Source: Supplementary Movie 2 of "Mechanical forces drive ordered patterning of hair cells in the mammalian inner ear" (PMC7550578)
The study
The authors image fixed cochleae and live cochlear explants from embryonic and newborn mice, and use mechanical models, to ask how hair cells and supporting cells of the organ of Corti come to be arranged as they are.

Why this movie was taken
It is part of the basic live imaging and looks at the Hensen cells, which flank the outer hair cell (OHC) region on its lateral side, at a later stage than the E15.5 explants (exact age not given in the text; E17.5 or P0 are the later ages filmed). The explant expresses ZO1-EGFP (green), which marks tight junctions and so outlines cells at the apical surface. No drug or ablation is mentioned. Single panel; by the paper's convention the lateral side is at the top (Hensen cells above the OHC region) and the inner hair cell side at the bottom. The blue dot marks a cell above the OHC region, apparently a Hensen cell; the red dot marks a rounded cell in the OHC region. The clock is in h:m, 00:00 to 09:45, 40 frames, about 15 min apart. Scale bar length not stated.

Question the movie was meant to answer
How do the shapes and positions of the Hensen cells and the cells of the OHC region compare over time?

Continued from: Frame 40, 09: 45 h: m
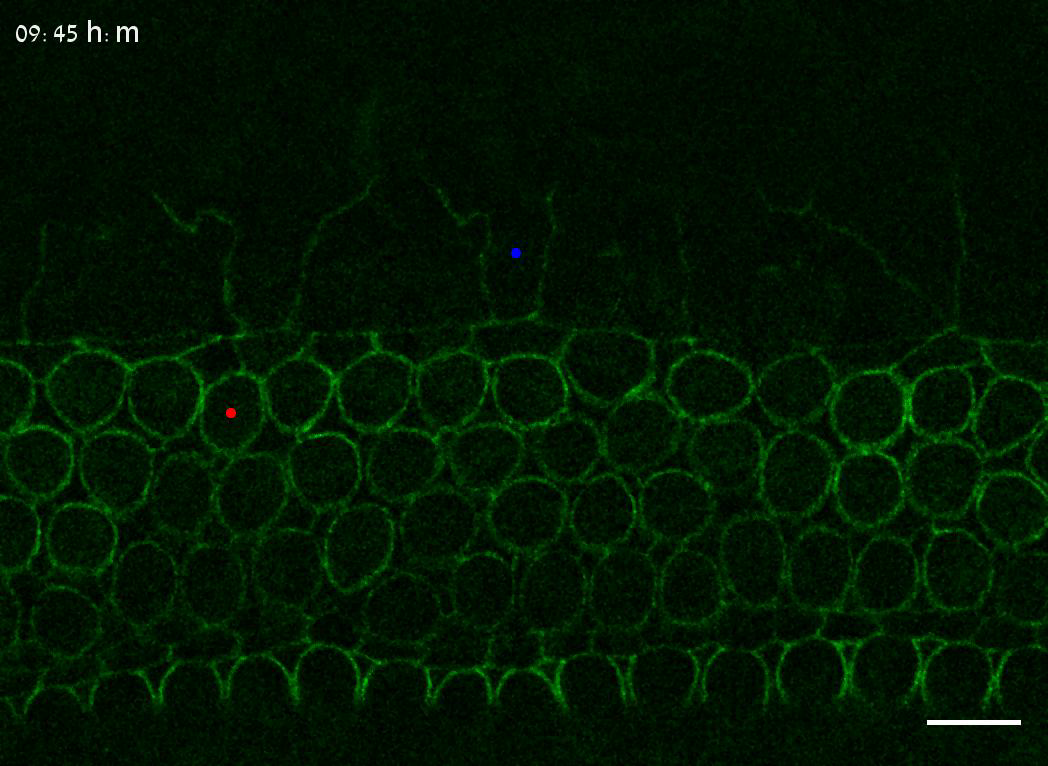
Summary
The organ of Corti must keep a sealed apical surface while its cells move into place. ZO1-EGFP shows two neighbouring tissues behaving differently within that continuous sheet. The OHC mosaic, with hair cells held between narrow supporting-cell surfaces, keeps its order from 00:00 to 09:45 while slowly spreading across its width. The adjoining Hensen cells slide lengthwise past it throughout.

The marked Hensen cell gains just over four hair-cell diameters on the nearly stationary marked hair cell. It averages about 0.6 diameters per hour until 02:00 and about 0.3 in the last two hours. A much weaker shear, about a third of a diameter in all, runs between the outermost hair cells and the inner hair cells. Slip therefore concentrates at the Hensen interface, so contacts there must be remodelled without an obvious break.

The Hensen sheet also deforms: it compresses locally around 02:00, 06:30 and 09:45 and moves more coherently around 03:15. By 07:45 the cells near the marked one move together again, but those far ahead lag. Supporting-cell contacts sometimes tilt with passing Hensen junctions and recoil, most clearly at 06:00–06:15, consistent with temporary grip. The origin of the driving force, and whether the motion points toward base or apex, remain unknown. In younger cultured cochleae, cells on the lateral side of the duct flow from base to apex [PMC7935486]; whether this slide is related cannot be told here.

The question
The movie answers the descriptive question clearly for this explant. Hensen cells have broad, changeable apices and move along the cochlea. OHC-region hair cells stay rounded and move little lengthwise, with no clear neighbour exchange. The dots begin almost level at 00:00, then separate progressively at 02:00, 05:45, 07:45 and 09:45. The nearly stationary marked hair cell rules out whole-explant drift as the cause. The marked Hensen cell narrows along the interface to less than half its initial width, whereas the marked hair cell keeps its lengthwise width and elongates only about 15% across the organ.

The mechanism is answered only partly: shear between the populations is visible, but force and stiffness are not measured, and one explant cannot establish what happens in vivo.

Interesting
First, the domed Hensen cell broadens along the interface by roughly 40% while the marked cell ahead narrows to less than half. Neighbours may redistribute apical area under compression. The widths are convincing; conserved area is uncertain because the lateral ends fade. Whole-cell membrane labelling and volumetric imaging would test this.

Second, supporting-cell contacts tilt and recoil as Hensen junctions pass. Adhesions may act as reversible friction points. I am moderately confident in the motion, less in the mechanism, since 15-minute sampling and changing focus limit timing. Faster imaging with cadherin and myosin reporters, laser cuts at loaded contacts and mild adhesion inhibition would test it.

Third, the organ spreads across its width: the distance from the outermost hair cells to the inner hair cell borders grows steadily by about a fifth, and the supporting-cell strip beside the Hensen cells roughly doubles near the marked hair cell. Hair-cell apices lengthen in that direction by only about 8% on average, so supporting-cell surfaces probably take up much of the rest. Hensen movement could pull these surfaces open, the supporting cells could expand themselves, or the explant could flatten. I am confident in the spreading and less in its cause; tissue tilt could contribute, but alone should stretch the apices as much as their spacing. Three-dimensional segmentation, and ablating Hensen cells while tracking this spread, would separate these possibilities.

